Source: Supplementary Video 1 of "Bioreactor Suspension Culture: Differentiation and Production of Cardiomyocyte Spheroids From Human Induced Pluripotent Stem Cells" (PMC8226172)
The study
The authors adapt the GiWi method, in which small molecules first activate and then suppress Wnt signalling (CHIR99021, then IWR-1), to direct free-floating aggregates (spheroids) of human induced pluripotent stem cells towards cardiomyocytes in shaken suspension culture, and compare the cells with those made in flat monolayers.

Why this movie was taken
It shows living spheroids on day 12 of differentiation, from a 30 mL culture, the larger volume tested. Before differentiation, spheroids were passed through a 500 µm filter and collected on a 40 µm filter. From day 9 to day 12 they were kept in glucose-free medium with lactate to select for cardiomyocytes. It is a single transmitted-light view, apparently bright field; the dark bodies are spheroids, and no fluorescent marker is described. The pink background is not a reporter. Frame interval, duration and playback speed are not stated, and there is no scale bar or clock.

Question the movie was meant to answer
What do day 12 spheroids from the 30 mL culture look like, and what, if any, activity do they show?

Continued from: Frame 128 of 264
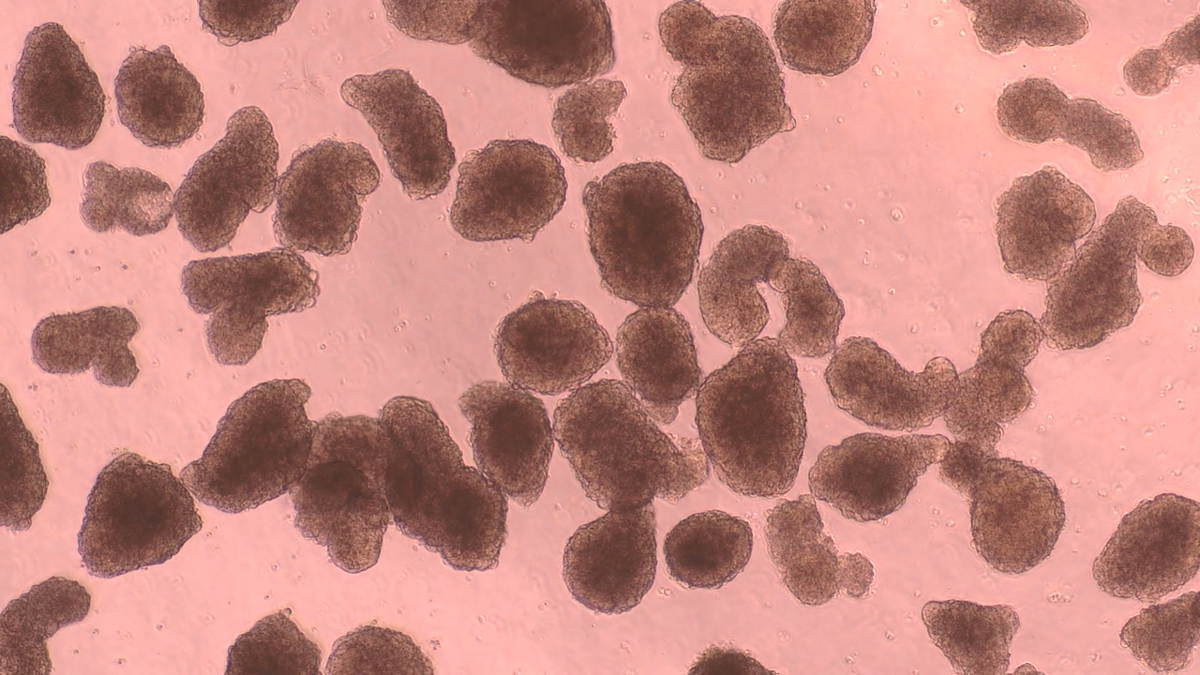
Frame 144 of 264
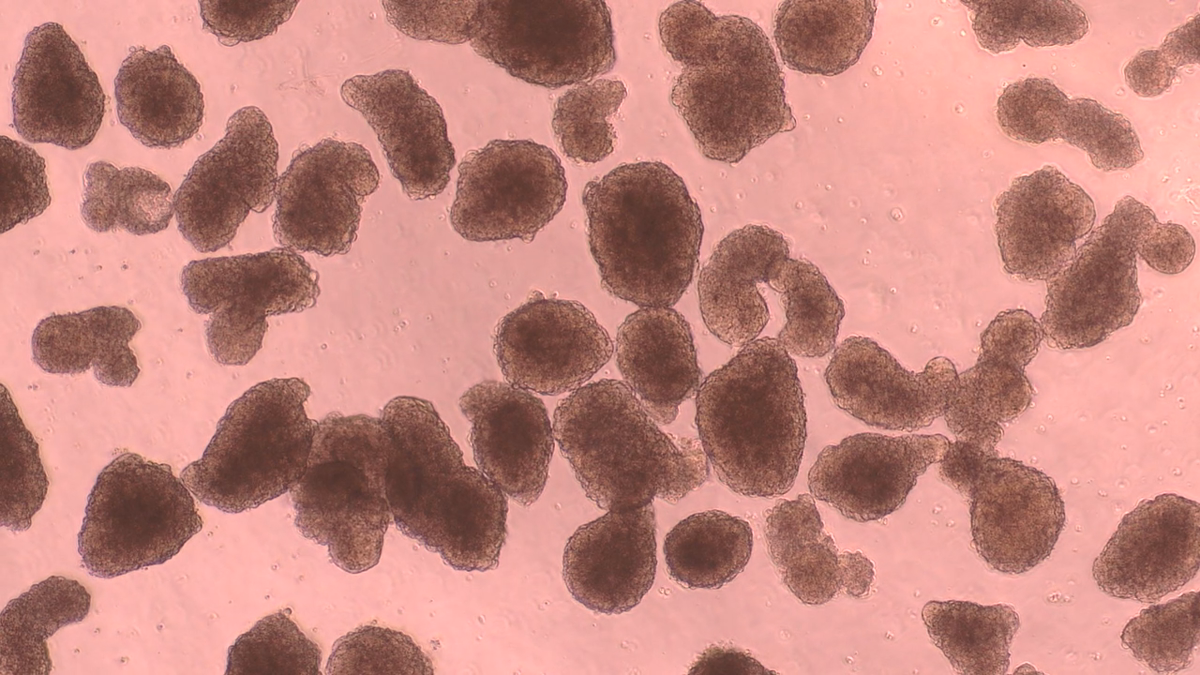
Most spheroids are between beats, so this interval shows relaxation. The thin-walled spheroid returns to rest, and the clustered spheroid's overlapping lobe, elongated neighbour and adjoining spheroid relengthen together after their shared beat. The tissue goes back to nearly the same position each time, as expected of elastic recoil once calcium is cleared, and unlike growth or drift.

Near the end, the tapered spheroid, its round lobe and the chain's upper lobe contract at about frame 141, still on a 42-frame cycle. The cluster's pale lower tip moves near frame 142 while the overlapping lobe rests, which strengthens the case for two pacemakers within that cluster. A spheroid with its own rhythm must be poorly coupled to its neighbour, or its excitation must fail at the contact, as happens with conduction block in other fused cardiac tissues (PMC5929561). The chain's bud has not yet followed the upper lobe.

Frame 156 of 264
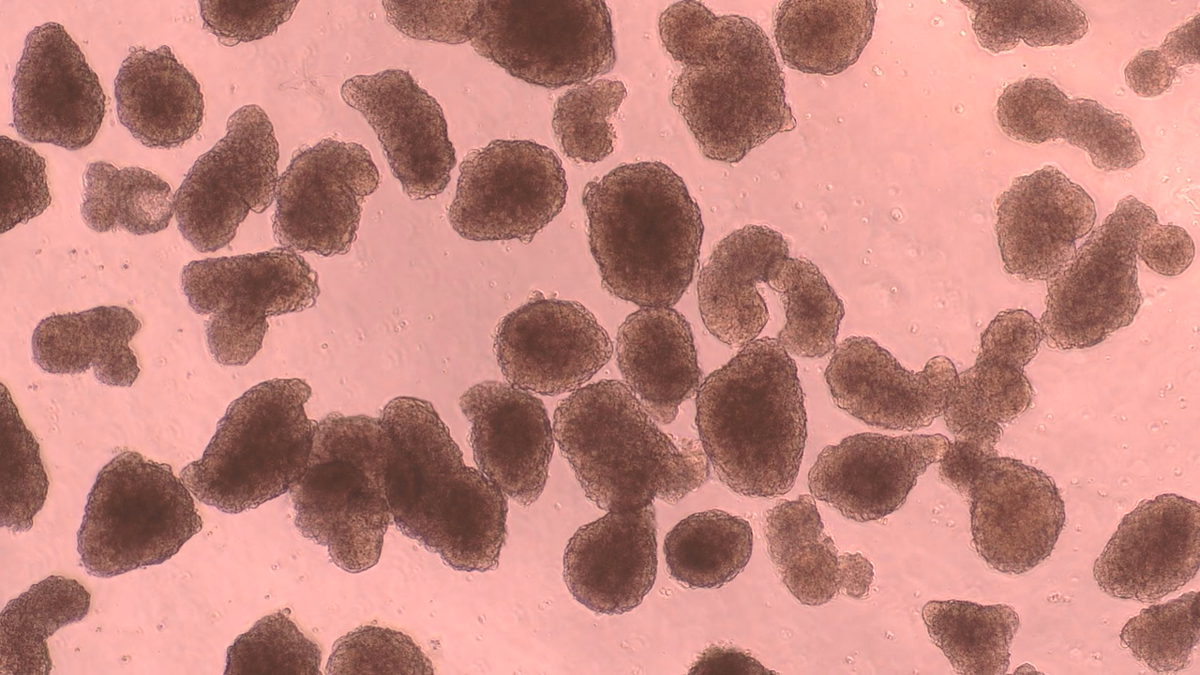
Many spheroids contract within these few frames, each at its own moment. The T-shaped and broad oval spheroids deflect near frame 145, after 49 and 66 frames, the horseshoe's left arm and the touching central pair near 150, and the triangular spheroid near 155, after about 64. Bodies with different cycle lengths will sometimes bunch like this by chance, so it is not evidence of coordination.

The chain settles an earlier question. Its bud and neighbouring lobe beat near frame 151, ten frames after the tapered spheroid and the chain's upper lobe. This lag has grown from four frames in the first cycle, so excitation is not simply passing along the chain with a fixed delay; two rhythms of about 42 and 44 frames meet within it. The horseshoe's left arm moves while its right arm does not follow, so the same holds there. The thin-walled spheroid and the overlapping lobe are both at rest.

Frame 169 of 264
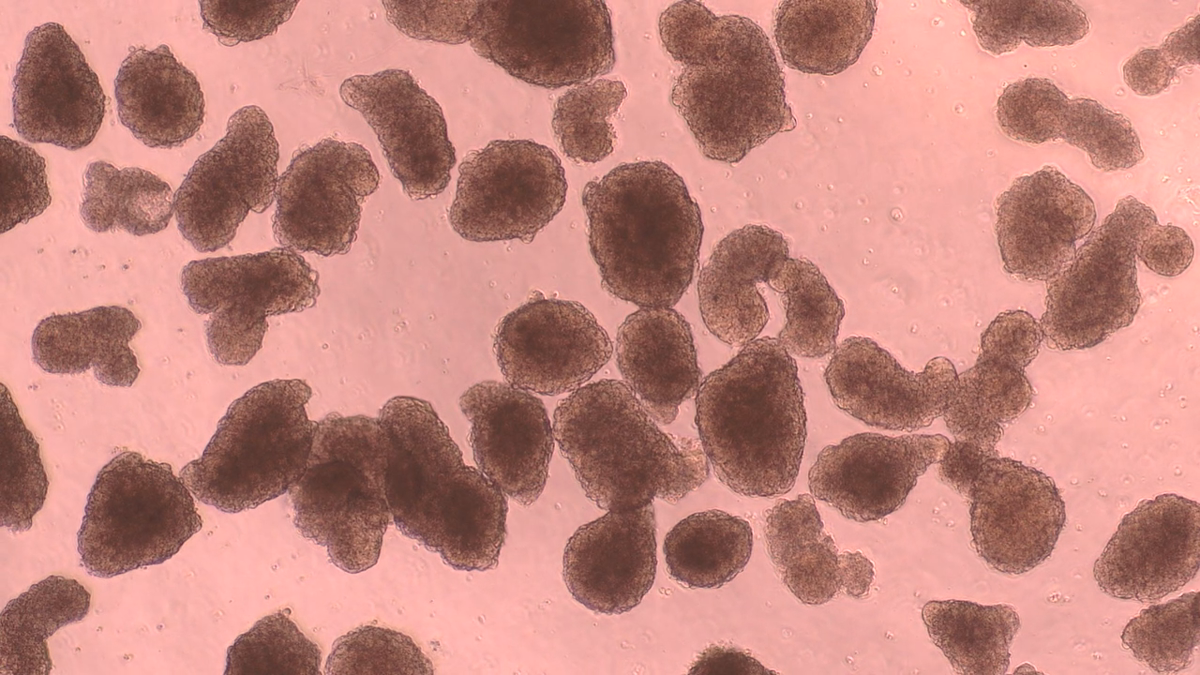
The clustered and thin-walled spheroids contract almost together, near frames 162 and 163. This is a coincidence of two independent rhythms: their cycles are about 49 and 40 frames, and at the cluster's previous beat they were some 11 frames apart. Within the cluster, the overlapping dark lobe, the elongated neighbour and the adjoining spheroid start together as before. The shared rhythm there persists, while the thin-walled spheroid has no contact with them.

The curved spheroid and the round one above the thin-walled body also beat near frame 166, after 50 and 61 frames. The round spheroid rocks by more than one degree and changes shape only slightly, which probably means that cardiomyocytes on one side pull harder than those elsewhere. The T-shaped spheroid, the horseshoe and the broad oval spheroid, which contracted in the preceding interval, are relaxing.

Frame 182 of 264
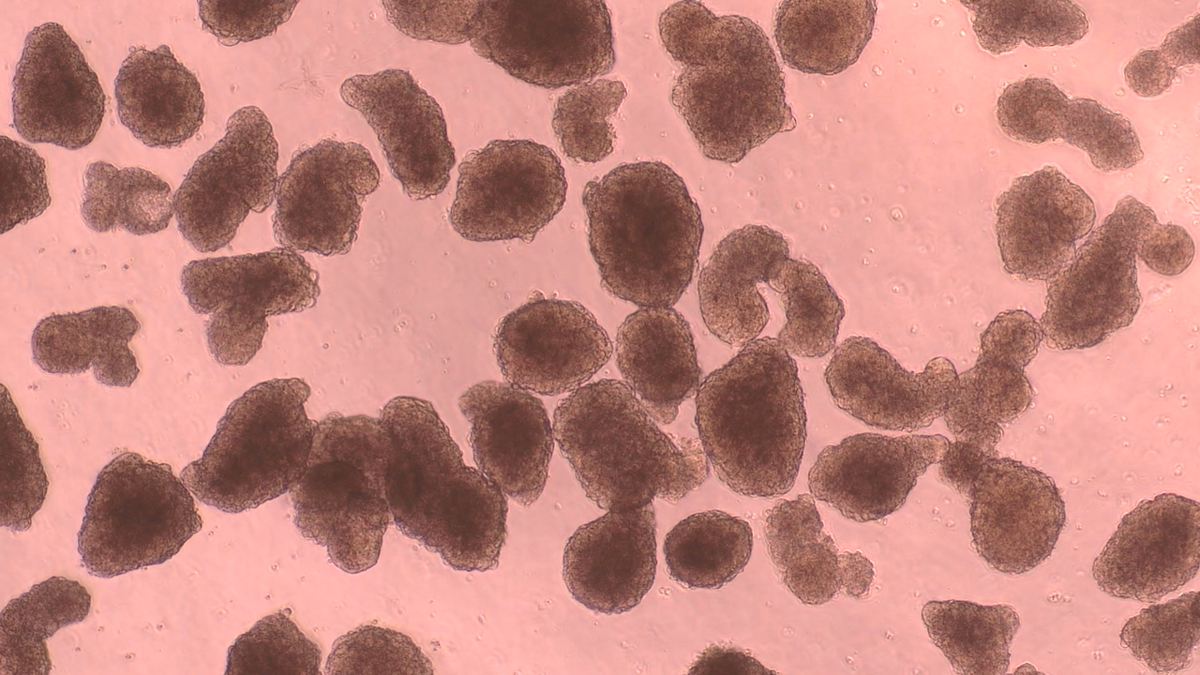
The clustered spheroid and the thin-walled spheroid relax, their margins returning to the positions held before their beats near frames 162-163. The thin-walled body recovers sooner, within about ten frames to half, against about twenty in the cluster. Faster relaxation could reflect quicker calcium clearance, a smaller mass of tissue, or less viscous drag from neighbours.

Few spheroids begin to contract now. The small three-lobed spheroid beats near frame 171 after 46 frames, and the comma-shaped one near 173 after 54. Two touching spheroids at the field's edge show how little contact may matter: one beats about every 28 frames and the other, contracting near frame 176, about every 52, with no fixed relation. The T-shaped spheroid and horseshoe rest between beats. Regular beats in so many bodies suggest that pacemaking cells are common in these spheroids, although beating cannot show what fraction of the cells are cardiomyocytes.

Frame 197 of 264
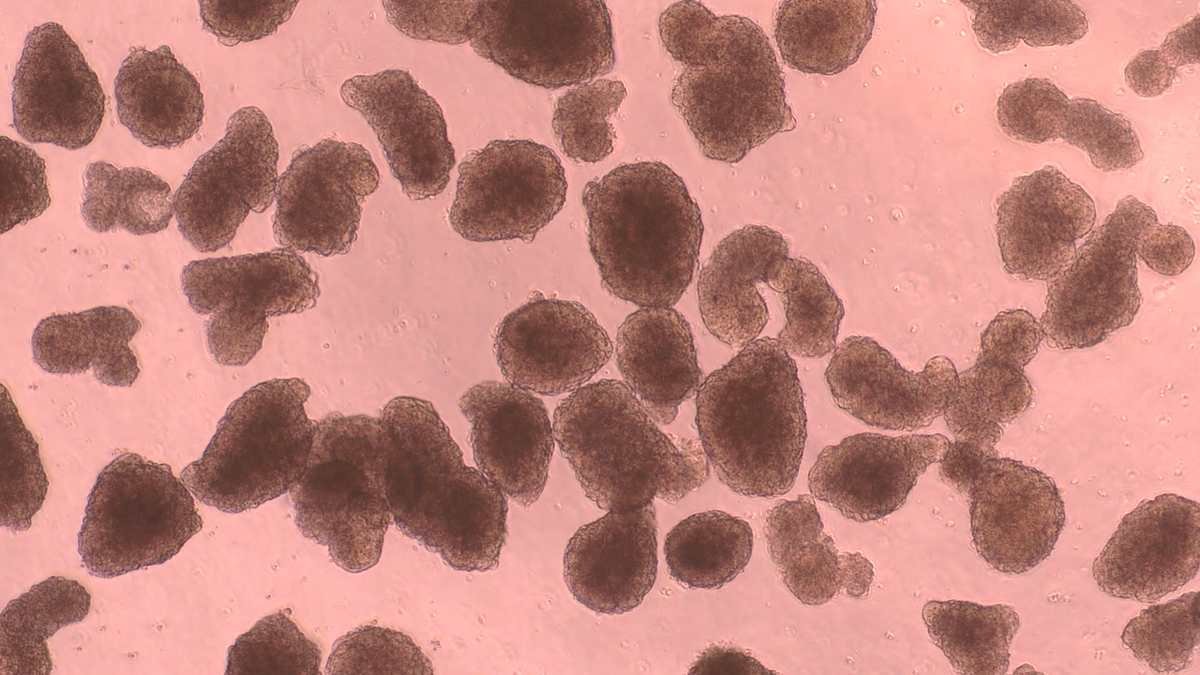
The chain and its neighbours keep beating, with their two rhythms moving further apart. The tapered spheroid, its round lobe and the chain's upper lobe contract near frame 183. The pale bud and the lobe beside it follow their own cycle near frame 195, twelve frames later, against four in the first cycle. Cardiomyocytes on the two sides of that narrow join are therefore not entrained, although each side drags a little on the tissue between.

The T-shaped spheroid beats near frame 194, bar and leg together, and the horseshoe's left arm contracts at the same time, after 49 and 44 frames. The touching central pair starts at the end, on its 47-frame cycle. The thin-walled spheroid and the overlapping dark lobe are both resting, with about 40 and 48 frames between their beats. The cluster's pale lower tip moves alone near frame 187.

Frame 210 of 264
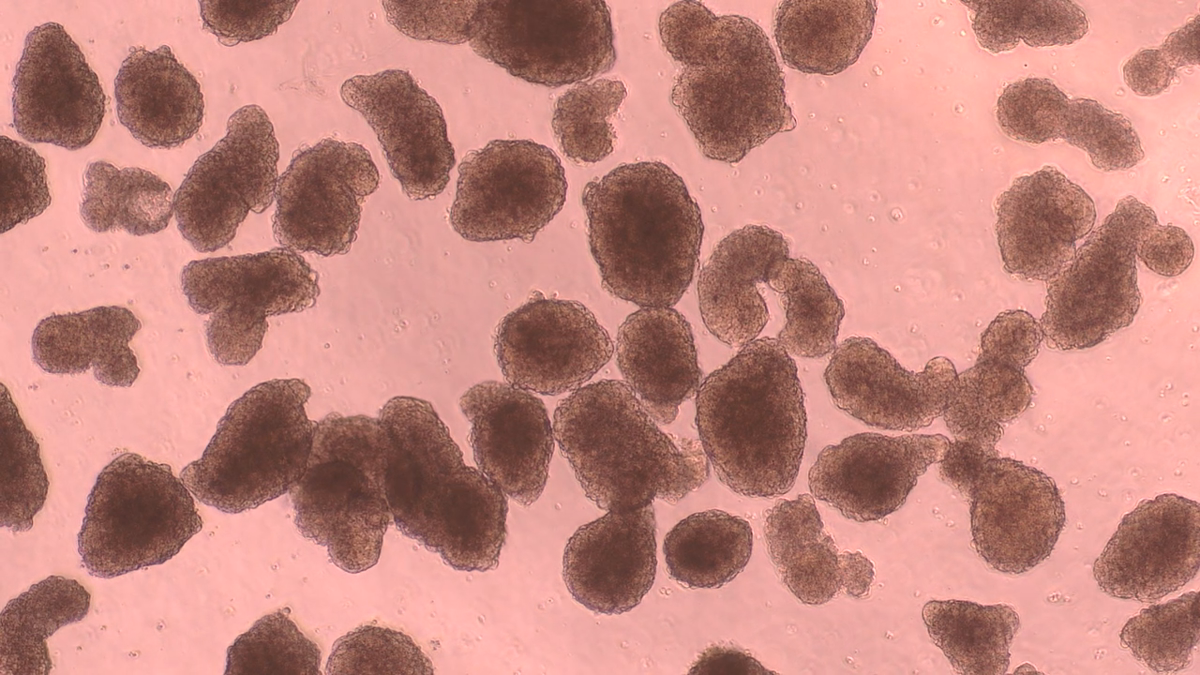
The thin-walled spheroid beats near frame 203, exactly on its 40-frame rhythm, with the rim and part of the outer margin displaced. The spheroid touching it contracts near frame 207, after 52 frames. Their beats fall close together only because their cycles have drifted into near alignment; at the thin-walled body's previous beat the neighbour had moved eight frames earlier.

A large, partly visible spheroid deflects near frame 205, 77 frames after its last beat, and the clustered spheroid starts again at frame 210, after 48, with its overlapping lobe, elongated neighbour and adjoining spheroid together. The curved, comma-shaped and triangular spheroids are at rest. The steadiness of each interval, usually within a frame or two, suggests one dominant pacemaking site per spheroid rather than several competing sites, although the site cannot be located here.

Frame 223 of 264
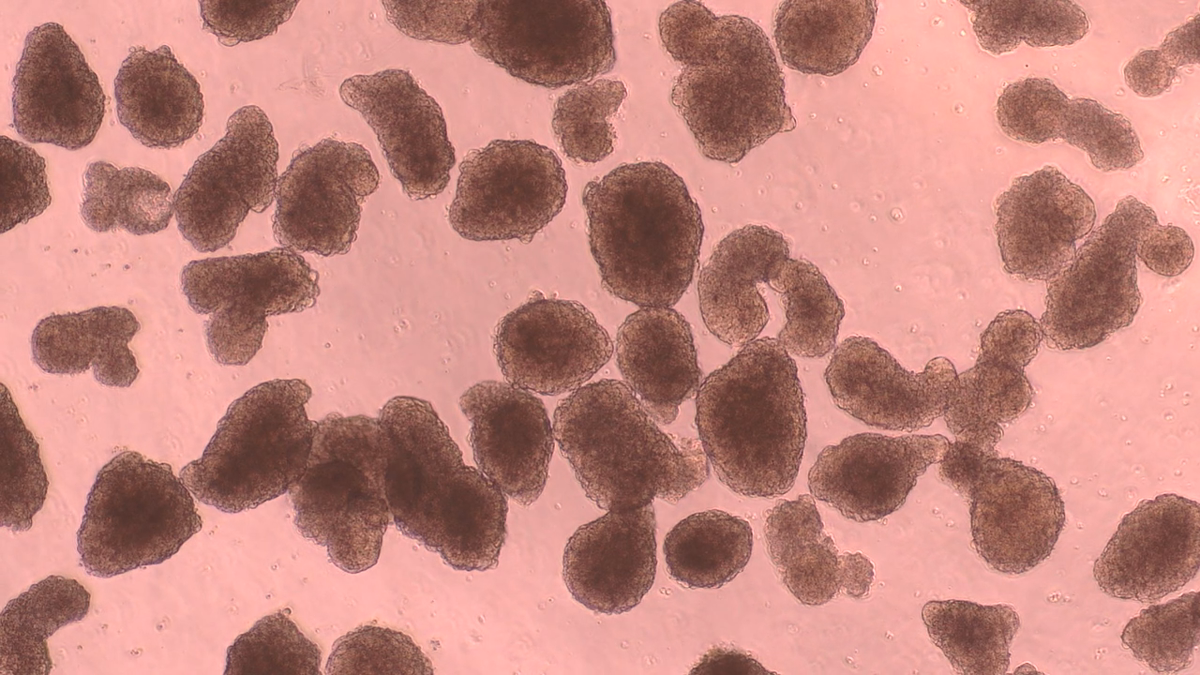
The thin-walled spheroid relaxes, while the clustered spheroid holds its deflected posture from the beat at frame 210, in the overlapping lobe as well as its neighbours. The broad oval spheroid contracts near frame 212 after 67 frames, the curved one near 217 after 51 and the triangular one near 220 after 65.

The slowest rhythms now repeat. The large spheroid and the lobed one touching it beat together near frame 222, 112 frames after their last shared beat, and a partly visible body at the field's edge deflects near 211, 144 frames after frame 67. Their shared timing makes coupling between the first two likely, though one could be towing the other. Slow beating need not mean weak tissue: these bodies move about as much as faster ones, so the pacemaker interval probably differs more than the force. Size, cell type and cooling on the stage could all contribute.

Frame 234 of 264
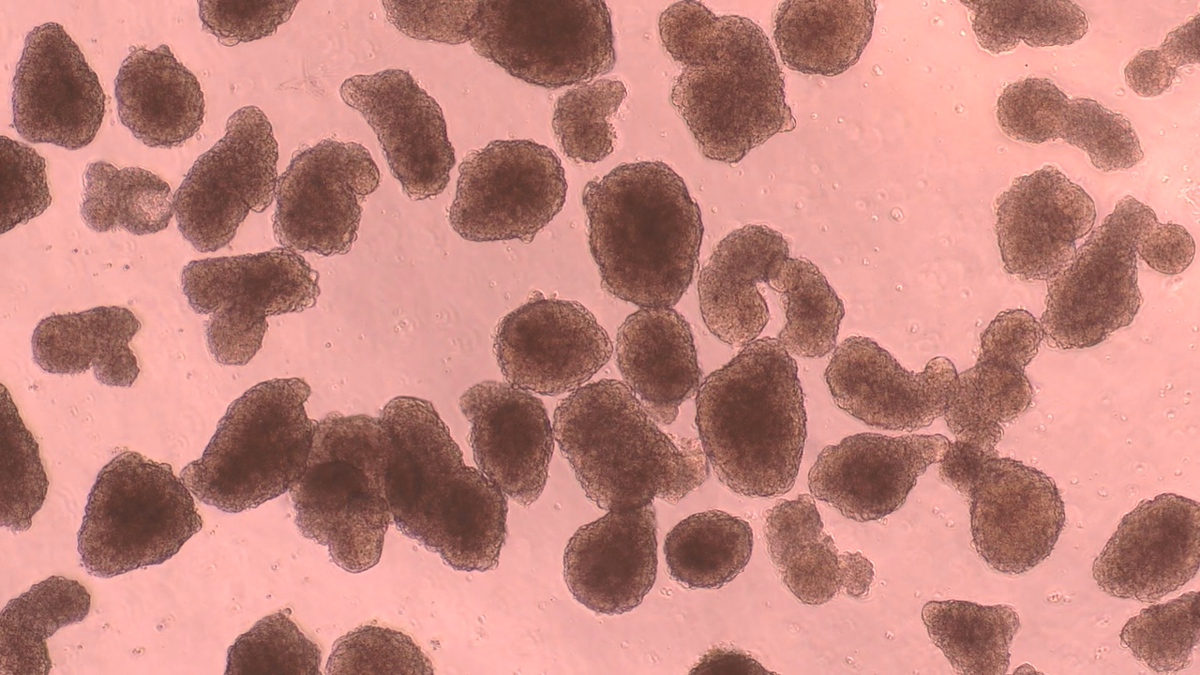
The clustered spheroid relaxes: its overlapping lobe and the neighbours that share its rhythm return towards rest after the beat at about frame 210. The darker upper border seen in the lobe at the end belongs to this return and is not a new contraction. The cluster's pale lower tip moves separately, near frame 228.

Other spheroids contract on their own cycles. The tapered spheroid, its round lobe and the chain's upper lobe beat near frame 226, the comma-shaped spheroid near 226 after 53 frames, and the round spheroid above the thin-walled one near 227 after 61. The round spheroid below the central pair beats near frame 233, after 43 frames, while the spheroid it touches rests, so that contact still carries no common rhythm. The thin-walled spheroid and the horseshoe are between beats.

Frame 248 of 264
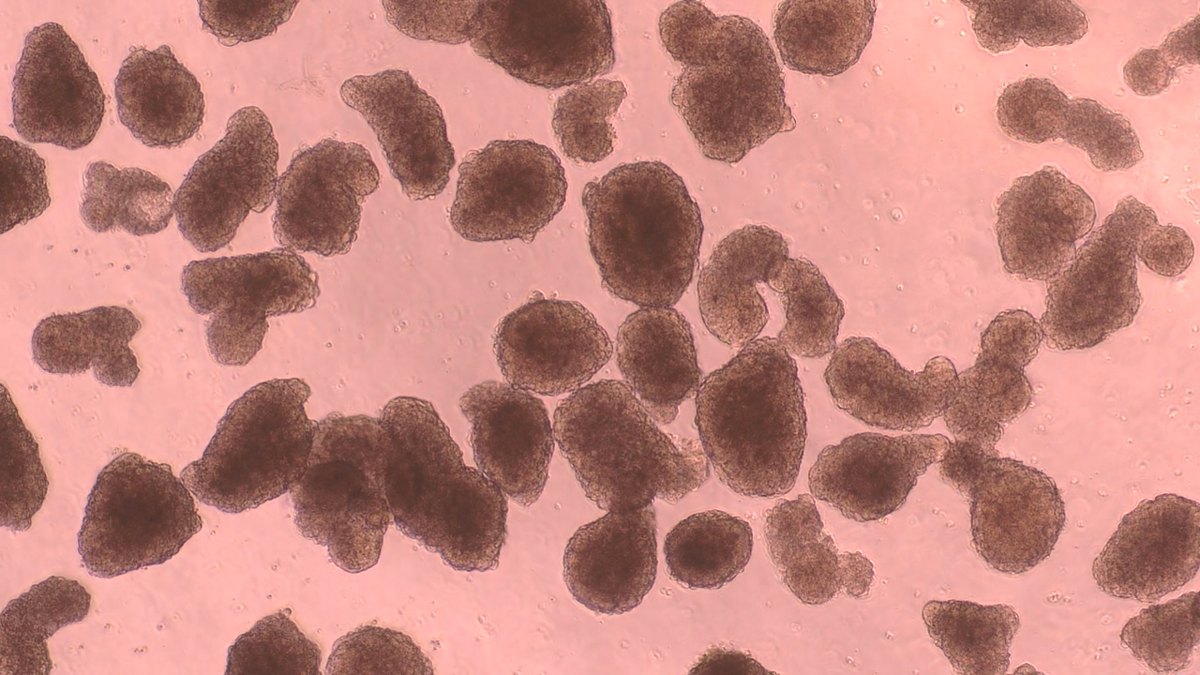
The thin-walled spheroid beats near frame 243, its seventh filmed beat, with intervals of 39 to 41 frames throughout. Its rim and outer margin are still displaced at frame 248. At about 30 frames per second this would be roughly 45 beats per minute, but the true timing is not stated.

The T-shaped spheroid contracts at the same frame, by chance, after 49 frames. The chain's bud and neighbouring lobe beat near frame 238, again twelve frames behind the tapered spheroid. The horseshoe's left arm moves with them at frame 238, yet in the first cycle it led the chain by about four frames, so this too is drift between separate rhythms. Its right arm does not follow, and the gap between the arms widens only slightly as the left arm moves. The clustered spheroid rests between beats, and the central pair contracts together near frame 245.

